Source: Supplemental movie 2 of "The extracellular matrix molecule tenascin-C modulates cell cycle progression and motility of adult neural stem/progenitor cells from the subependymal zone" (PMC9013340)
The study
The authors take cells from the subependymal zone of the lateral ventricle wall of 9–11-week-old wild-type and tenascin-C knockout mice, grow them on poly-D-lysine alone or with added laminin-1 or tenascin-C, and follow single cells and their progeny by time-lapse microscopy.

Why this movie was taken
It is an example of knockout (Tnc-/-) cells on poly-D-lysine alone, the control substrate, in medium without added growth factors. Single-panel phase contrast, greyscale, no fluorescent marker. Cultures were imaged every 5 min for up to 6 days; the exact time span and interval of this clip are not stated, many frames are repeats, and there is no printed clock or scale bar.

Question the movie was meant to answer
How do knockout cells behave on this substrate over time, in division, shape, movement and attachment?

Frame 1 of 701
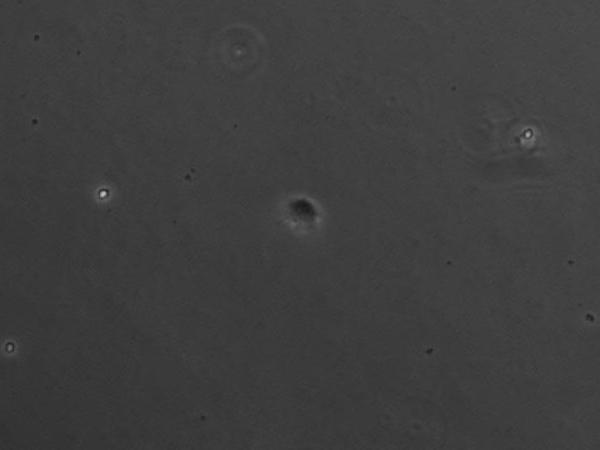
A single cell from the subependymal zone, the neurogenic niche lining the lateral ventricle, has been taken out of its tissue and must now behave without niche neighbours or added growth factors. In the adult mouse, this zone holds slowly dividing astroglia-like stem cells, which produce fast-dividing progenitors and then migratory neuroblasts. Their matrix includes tenascin-C, a large glycoprotein known from other work to modulate integrin adhesion and growth-factor responses. If the file order is right, this cell lacks tenascin-C and sits on poly-D-lysine, a polycation that holds the negatively charged cell surface electrostatically but offers no specific integrin ligand. Any matrix signal must then come from what the cell secretes or what the medium supplies. Following it and its progeny tests how it divides, spreads, moves and stays attached under these control conditions.

For now the cell is isolated and compact, with no long process and no sister beside it. Its phase-dark body lies to one side of a paler, granular margin, suggesting that it has settled and perhaps begun to spread slightly. The much smaller bright bodies nearby are probably debris or dead-cell remnants. Shape alone cannot tell us whether it is a stem cell or a progenitor.

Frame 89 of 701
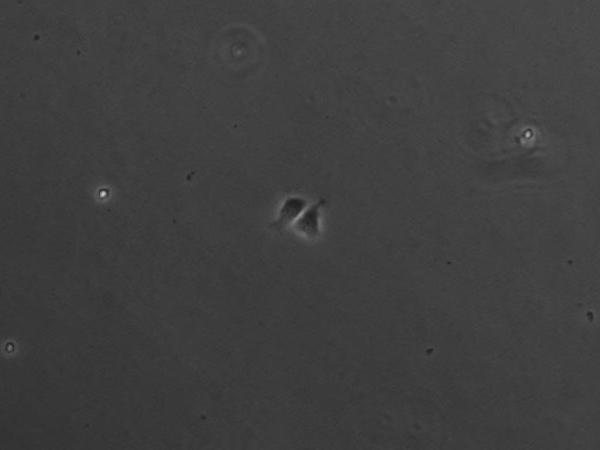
The knockout cell has divided. It pulls in its spread margin after frame 47, rounds into a smooth sphere by 53, and at 55 two similarly sized daughters lie in its place; both flatten again by 59. Rounding followed at once by cleavage is mitosis, not the arrival of a second cell. So this cell could finish a cycle without added growth factors or a laminin coat, probably using signals received before plating or made by the cell itself. Equal size does not tell us whether the daughters share the same fate.

The daughters stay pressed together, with a bright phase edge along their boundary, and have not migrated apart. Each is now repolarising. The lower daughter has an upper protrusion by frame 63, which fades and returns, and briefly tries the opposite corner around 77–81. Its sister's first faint points fade, and one forms on its outer side by 83–89, so the two cells now point in roughly opposite directions. This coming and going suggests actin-driven probing of the substrate rather than fixed processes.

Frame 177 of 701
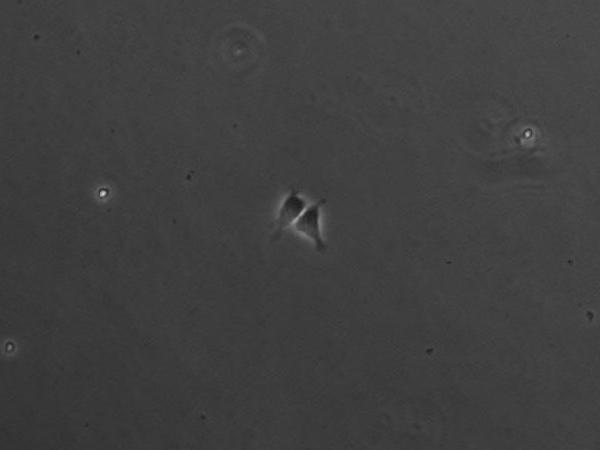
The two knockout daughters are settling into a more elongated, two-ended shape without migrating or dividing again. The lower daughter's upper protrusion weakens to little more than a faint tip around frames 107–131, then thickens again by 139. Meanwhile it extends a second from its opposite corner, faint by 109–113, distinct by 131 and still there at 177, ending in a small foot. Its sister keeps probing on its outer side and also puts out a short point at its other end, first seen at 109–113 and repeatedly from 139 on. Unlike the earlier probing, the lower daughter's second process has lasted, so its tip is probably anchored well enough to resist retraction, with microtubules perhaps entering behind the actin-rich tip.

Both cell bodies stay in place with the boundary between them intact. Opposing tips could balance traction, while sister adhesion or strong electrostatic attachment to poly-D-lysine could also hold the pair; these images cannot separate those causes. Two-ended shape fits glial and neuronal progenitors alike, so fate remains open.

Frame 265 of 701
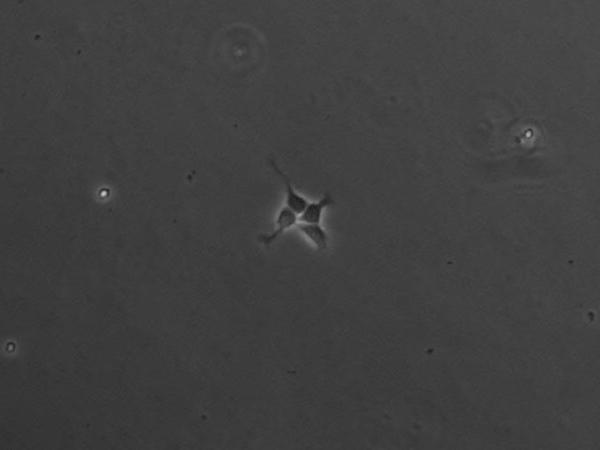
Both knockout daughters have divided again, nearly in step, turning the pair into a cluster of four. Through frame 206 both keep two-ended shapes. By 221 one has pulled in its processes and become round and phase-bright, as expected for mitotic rounding, while its sister is still elongated; by 236 both have divided. The sisters therefore had similar cycle lengths, fitting amplifying progenitors but not proving that identity. The four bodies are visibly smaller, so growth probably did not fully replace the volume halved at division.

Each new cell points a process outward, near where its mother's tips had been. Retraction fibres or adhesive traces left by the mother may guide respreading, though crowding on the inner side could also favour outward growth. The upper cell then extends a long, thin process and its neighbour a shorter, footed one, while the lowest cell's tip becomes blunter. The bodies remain clustered, so process extension has not yet become migration.

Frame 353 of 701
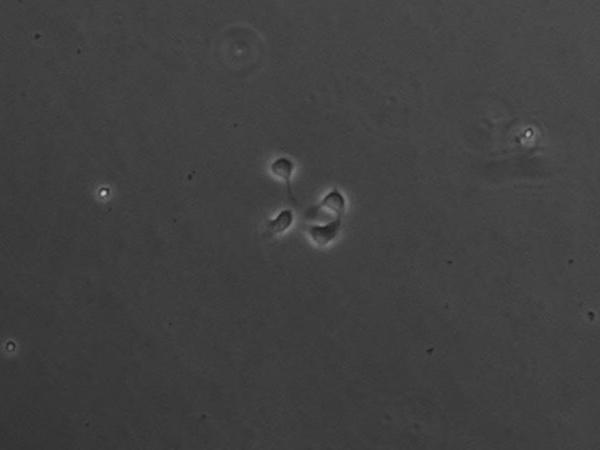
The knockout cells are turning process extension into body movement, and the cluster of four loosens without another division. The upper cell shows the sequence best: its long process thickens and broadens at the tip while the body makes several short advances toward it, at frames 299, 303 and 321, and falls back each time. At 327–329 the body jumps out, leaving a thin tail reaching back, and it has stayed near the tip since. Slow preparation followed by quick displacement resembles the nucleokinesis of migrating neuroblasts, in which microtubules and dynein pull the nucleus while myosin II contracts behind it. The repeated recoil suggests instead, or as well, that the body was tethered at the centre and jumped once those contacts gave way. One step does not establish neuroblast identity.

The right-hand cell follows, enlarging its outward process and shifting its body into it between frames 349 and 353, still trailing an inner extension and touching the lower cell. The left cell instead shortens its process and stays near the centre. Sister adhesion and poly-D-lysine therefore do not prevent movement, but the four cells are not moving in step.

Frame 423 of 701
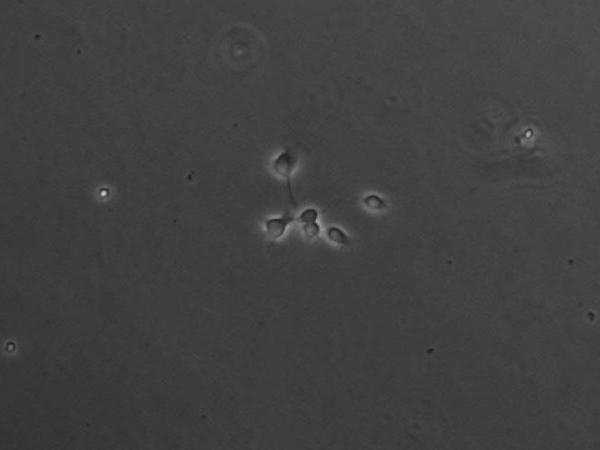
Two of the four knockout cells have completed a third round of division, giving six cells, and some daughters now leave their sisters almost at once. The right-hand cell withdraws its inner extension, rounds by frame 377 and is two smaller cells by 385. The lower cell becomes round and phase-bright at 401 and is two cells by 405. These two are themselves sisters from the second round, so their cycles were close in length. Motility did not mean cell-cycle exit: the right-hand cell had shifted its body shortly before dividing.

In each new pair one daughter stays central while the other moves outward. The outer right-hand daughter is clear of its sister by 395. The thin strand between them at 399–401 and 407 comes and goes, and at 409 the inner daughter's curved process reaches toward its sister without touching, so it is a searching process rather than a persisting midbody. The second pair has parted by 423, its inner daughter now against the inner daughter of the other pair. Adhesion is thus exchangeable, not restricted to sisters: that same inner cell also bridged to the left cell around 387–395.

The upper and left cells have not divided and look larger than the newborns; they may be cycling more slowly or may have stopped. The upper cell's tail still reaches toward the cluster, so its earlier displacement has stalled.

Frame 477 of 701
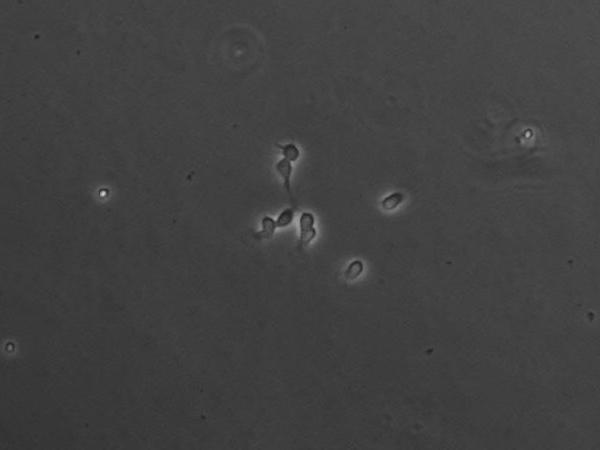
The upper and left knockout cells were only lagging, not out of cycle: both divide, completing the third round and bringing the clone to eight. The upper one is round and phase-bright at frames 431–433 and two cells by 435; the left one rounds by 433–435 and is two cells at 437. All four granddaughters of the founder therefore divided without added growth factors. These two are sisters and divide almost together, as the other sister pair did within about 20 frames, while some 30 to 50 frames separate the two pairs. Cycle length thus looks partly inherited from the mother.

The upper pair's inner daughter rebuilds a process toward the cluster by 435–437, along the path of its mother's vanished tail. This fits guidance of respreading by retraction fibres, known in other cultured cells (PMC7614879), or by adhesive residue. The process meets the inner left daughter, which at 457–459 leaves its sister and joins it in one thick strand, then turns to a central cell at 461 and is back with its sister by 463.

The two outer cells trail thin processes at 427–443, lose most of them by about 450, and then stay compact, creeping outward by less than a body length. Their fast dispersal was thus a brief post-division burst, perhaps limited by weak traction on poly-D-lysine. The other six remain loosely clustered, still extending processes.

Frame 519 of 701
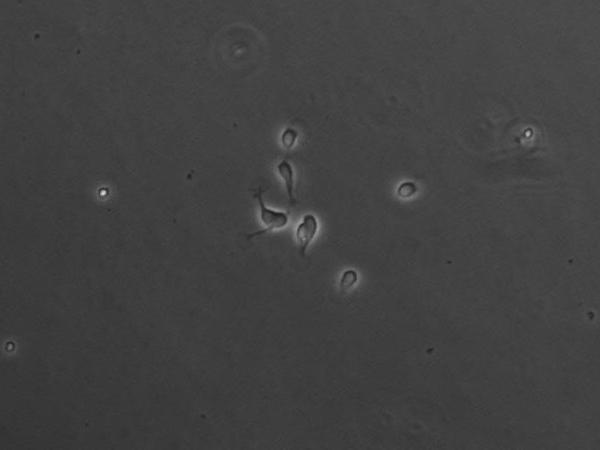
The clone, still eight cells, is in an interphase stretch of reshaping and slow dispersal, with no new mitotic rounding. The upper sisters part: their bodies have separated by frame 495, and the outer one ends compact, while the inner one keeps its process toward the cluster. That process touches the inner left cell at times, as at 485 and 513, and its tip broadens around 497 and 505, then narrows without drawing the body in, so an outgrowth here need not lead to migration.

The left sisters carry two long processes. One runs outward from the base of the pair by 479, and a second rises from the outer sister at 487 after its body lifts at 485. From 485 the first passes beneath the junction of the two bodies, so which sister owns it cannot be settled here. Both processes last to 519 and their tips probably hold well. The left sisters by 519 and the central pair from about 495 become so tightly apposed that their boundaries are hard to resolve; overlap is likelier than fusion or cell loss.

The two isolated cells shift less than about a body length and stay process-poor, whereas most clustered cells keep processes. Contact may support polarity, or these cells may simply adhere poorly to poly-D-lysine.

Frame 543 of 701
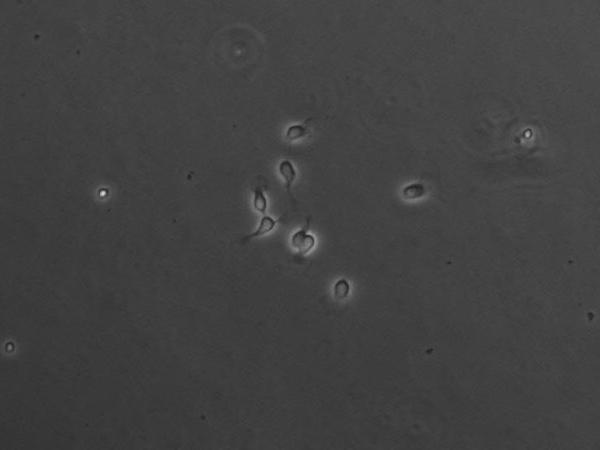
The left sisters begin to separate, each body shifting along its own anchored process, while the clone stays at eight cells with no clear new mitosis. Their bodies are distinct again by frame 521 and sit side by side through 537; by 533 the outer process can be followed into the inner sister. Between 537 and 543 the pair turns end to end: the upper body moves into the upward process while its sister swings down along the outer one, leaving a narrow neck between them at 543. The upward tip broadens at 535–541, before its body moves. This repeats the slow-preparation, quick-displacement sequence seen earlier and fits actomyosin pulling against a well-attached tip.

The central pair, touched by a left sister around 521–529, abruptly shortens at 541 into two apposed lobes by 543. Its boundary is visible again, supporting overlap over fusion. The lobes keep fine processes, so mitotic rounding is not established.

The upper cells repeatedly extend and withdraw short side protrusions, so the outer one has not lost the ability to probe. The isolated right and lower cells move only a fraction of a body length.

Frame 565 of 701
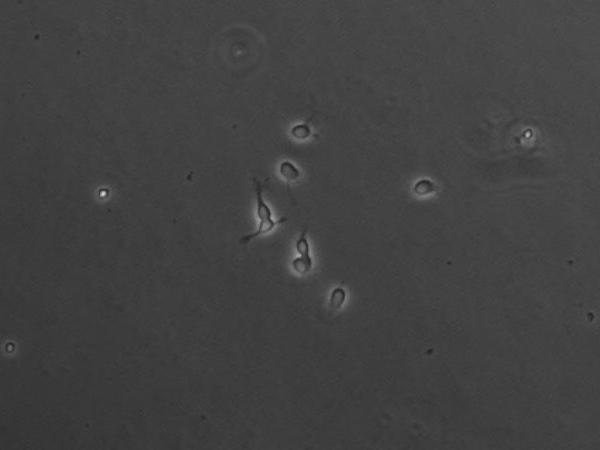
The left sisters part and then recoil. At frame 545 the upper knockout cell's body sits out near the tip of its process, tied to its sister only by a thin strand, but by 547 it is back against her. The two stay in contact through 565, mostly end to end and briefly side by side at 555. The upward process stays extended as the body returns, so its tip holds while a pull toward the sister wins, perhaps through adhesion or elastic tension in the strand. The lower sister keeps its outer process and repeatedly puts out and withdraws a short one on the opposite side, distinct again at 565.

The central pair turns from side-by-side lobes into an end-to-end chain by 545, with a process along one flank apparently bridging the two bodies. Its leading tip fans out around 561 and shrinks by 565. No extra cells appear, arguing against mitosis at 543. These two are the inner daughters of different mothers, so this lasting contact is between cousins.

The inner upper cell loses most of its process by 565, leaving a faint thread that could be a retraction fibre. The clone remains at eight, and its isolated cells shift only slightly: protrusion turnover is outpacing net migration.

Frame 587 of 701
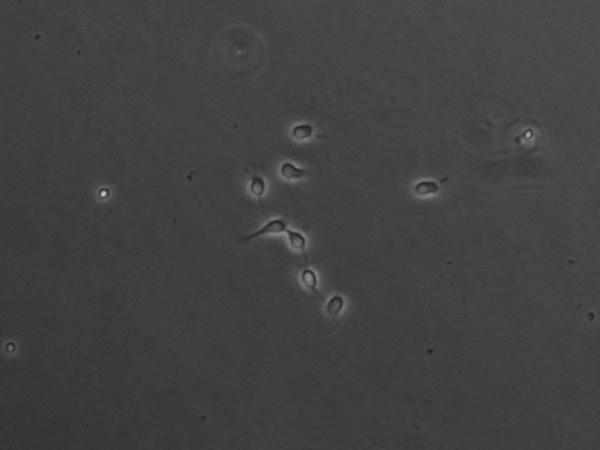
The clone's contacts are being exchanged as sister cells part, and its eight members form a looser, chain-like arrangement without dividing. The left sisters, still pressed together at frame 571, are apart at 573: the upper body has jumped to the tip of its long process, and a thin strand reaches toward its sister through 581. The persistent tip has now outlasted the sister contact, probably because adhesion gave way and stored tension pulled the body forward, as at 545 but this time without recoil.

The lower sister keeps its long outer process but, by 583, moves the other way, along its short inner one, and joins the upper central cell. The longer process therefore became the trailing one, so length does not predict direction. The central cousins also draw apart: the lower one extends a process toward the isolated lower cell from 569, follows it with its body and touches that cell at 579–581, then keeps only a thin, intermittent link. One of the two central cells is that isolated cell's sister, but their earlier overlap hides which, so this may or may not be a reunion.

The inner upper cell builds a protrusion on another side, so polarity can be reset, while the faint thread toward the cluster remains just detectable.

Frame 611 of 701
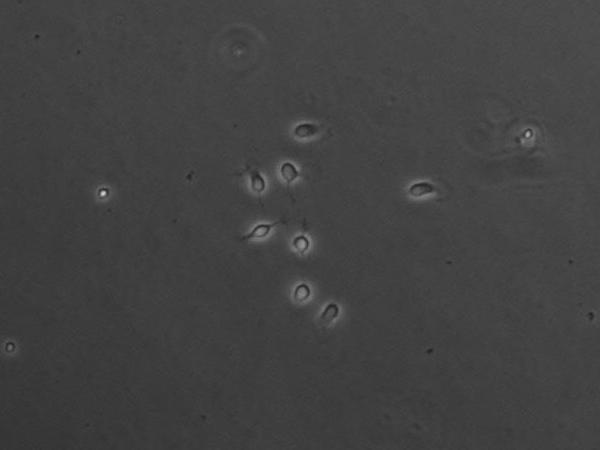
The knockout cells keep making and breaking contacts, and the clone stays at eight while its chain comes apart. The upper central cell shows how reversible this is. By frame 591 it has left the lower left sister and moved against the lower central cell, its cousin, but by 593–595 it has drawn back, paying out a process that remains as a link. The link fluctuates, thick at 599, thin at 601–603, dark again at 609 and gone at 611, so it behaves like an active process whose hold is lost and regained rather than a strand that simply thins. Meanwhile the lower left cell briefly meets its sister's process at 591, touches the upper central cell again at 597–607, then starts to move outward along its long process by 611. That process, which trailed before, now leads, so both ends can anchor and polarity is not fixed.

The inner upper cell grows a process toward the cluster at 605, along the line of the faint thread left by its old one, and by 611 its side protrusion has gone. Residue or a retraction fibre may have guided it. The right cell rounds at 591, then lengthens again without dividing, so rounding alone does not mark mitosis. The two central cells are compact at 611, and their rounding may likewise be only retraction.

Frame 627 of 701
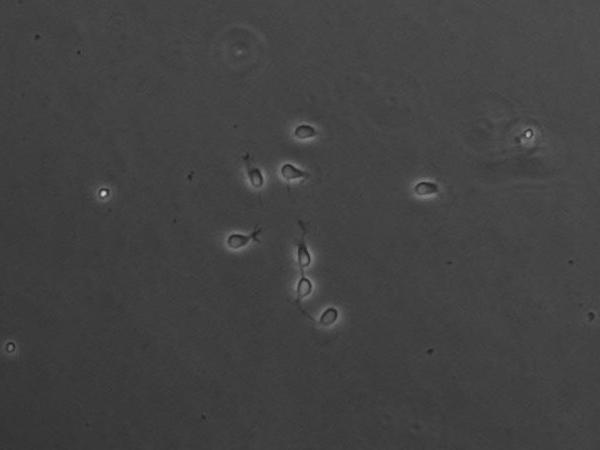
The two central knockout cells end a compact, process-poor phase by repolarising and reconnecting. Because each regrows processes without dividing, their rounding at frame 611 was retraction rather than mitosis. The lower central cell tries first: at 615 it elongates and links to the isolated lower cell, loses the link by 617 and regains it at 623–625. The upper central cell stays compact through 623. Then, between 625 and 627, it elongates, sends a long process away from its cousin and shifts its body toward her, making a three-cell chain and cutting the distance between the two bodies by almost half. The lower central body also moves toward it as the other link lengthens, so contractile tension along the new contact is plausible, though each cell may simply be moving on its own.

The lower left cell draws its body into its outer process by 621–623. Its inner process then shortens and forks by 623–625, so the rear is still able to probe. The inner upper cell keeps a new side protrusion from about 615, while its thread toward the cluster fades. The clone remains at eight.

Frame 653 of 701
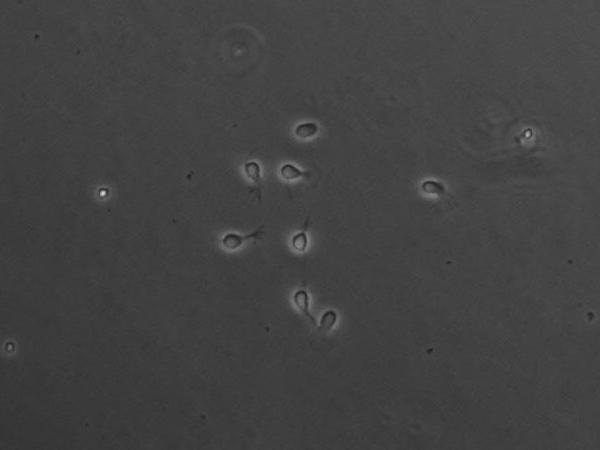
The three-cell knockout chain breaks at its newest link, and no cell rounds up or divides, so the clone stays at eight. The upper central cell draws back from its cousin by frame 631, paying out a thin strand. It swings toward her again at 641, then away by 643, keeping its opposite process throughout. That process probably gives it an anchor to pull against, with the cousin link as a weaker tether. The link is not passive: at 647 it splays into a small fan above the lower central cell, reconnects by 649–651 and is gone at 653, when that cell has moved toward the isolated lower cell, touching it through a thickened process. The two central bodies end twice as far apart as at 627, so tension along their link, if present, did not win here.

The upper left cell reverses its polarity. It probes with a forked process through 641, pulls in and shifts its body that way at 643, then at 645 extends a new process on the opposite side, whose tip splays by 653. The lower left cell's forked inner process keeps lengthening and shortening while its body barely moves. The isolated right cell shifts slightly outward and extends faint processes, so isolation does not abolish polarity.

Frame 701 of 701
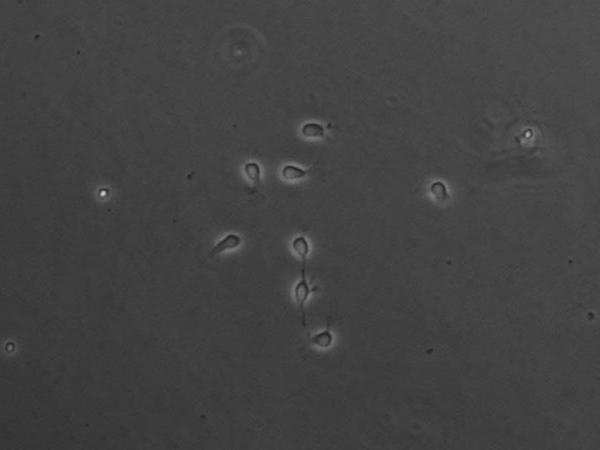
The two central knockout cells, cousins rather than sisters, reconnect and repeatedly draw together and apart. The link is back at frame 659, frays at 669 and 675, and is continuous again at 679–687 and 701. Each time the bodies approach, at 659, 673 and 701, they have closed by roughly a quarter or more of their separation, and by 675 they had sprung back from the first two. At 673 the lower one moves up as its link to the isolated lower cell appears to give way; at 701 that link is loose again and the upper one's opposite process has gone. This fits a tug between contacts, in which actomyosin contraction wins when an opposing anchor slips, though active migration by each cell remains possible.

The lower left cell replaces its inner process with an outer one by 667 but barely travels, and the upper cells' side protrusions come and go. The isolated right cell loses its faint process and becomes more compact. The isolated lower cell moves about a body length farther out.

The clip ends with eight surviving, attached cells. Since the last division they have crept apart, nearly doubling their mean distance from the clone's centre. One clone alone cannot assign this to tenascin-C loss.

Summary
An adult subependymal-zone cell lacking tenascin-C founded a clone of eight without added growth factors. The compact founder (frame 1) rounded and divided at frames 49–55. Its daughters became two-ended and divided nearly in step at 225–227. All four granddaughters then divided, at 385 and 405 in one sister pair and at 435 and 437 in the other, and no division followed through 701. Dividing cells withdrew their processes and rounded first; their daughters grew processes again.

Between divisions, cells probed with protrusions, probably actin-driven. Some tips held while the body later jumped toward them, as at 327–329 and 573, often after shorter advances that recoiled (299–325, 545–547). This is consistent with actomyosin pulling against an anchored tip until a tether gives way. Other processes withdrew or reversed roles, so neither length nor persistence predicted direction. Contacts formed and broke repeatedly, between cousins as readily as between sisters; the two central cells are cousins. Poly-D-lysine held the cells, but cell–cell adhesion stayed labile and the clone slowly spread.

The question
The movie answers this for one clone. It completed three division rounds, and all eight cells remained attached and apparently alive at 701. They switched among compact, one-ended and two-ended shapes, and rounding sometimes reversed without division (591–627). Movement was intermittent: short body jumps, a fast post-division dispersal of two cells (385–431), then slow creep. From 441 to 701 the mean distance of the cells from the clone's centre rose about 1.8-fold, and median nearest-neighbour distance about threefold. The isolated lower cell travelled about four body lengths after 477.

The companion movies give context. A wild-type clone on the same substrate stays packed as it divides and rounds up into a small sphere, so its cells hold each other more strongly than the substrate. Knockout cells on laminin-1 extend much longer processes; on tenascin-C many stay packed. The contrast fits loss of an anti-adhesive matrix protein, the explanation the authors favour, but one clone per condition cannot prove it. The legend (three divisions, eight cells) and the matching companion files support the identity of this clip. Missing timestamps prevent cycle length or speed being given in hours.

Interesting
First, no cell divides in the 264 frames after 437, whereas earlier cycles took about 160 to 210. The progeny may be slowing or leaving the cycle, perhaps as neuroblasts. Confidence is low to moderate, since the clip may simply end before a longer fourth cycle. Original timestamps, longer imaging and EdU, Ki67 and doublecortin staining would test it.

Second, new processes often retrace old ones: daughters extend where their mother's had been (229, 435), and one cell regrew a process along a faint thread it had left (605). Retraction fibres carry such memory through mitosis in other cells (PMC7614879); adhesive residue could do the same here. Confidence is moderate for the pattern but low for the mechanism, since crowding also favours outward growth. Membrane labelling and laser cutting of the fibres would test it.

Third, division timing follows lineage: sisters divide within 2 to 20 frames of each other, while 30 to 50 frames separate the two third-round pairs. Cycle length may be partly inherited from the mother. Confidence is low, with three sister pairs from one clone. Measuring sister and cousin intervals across many tracked clones would test it.

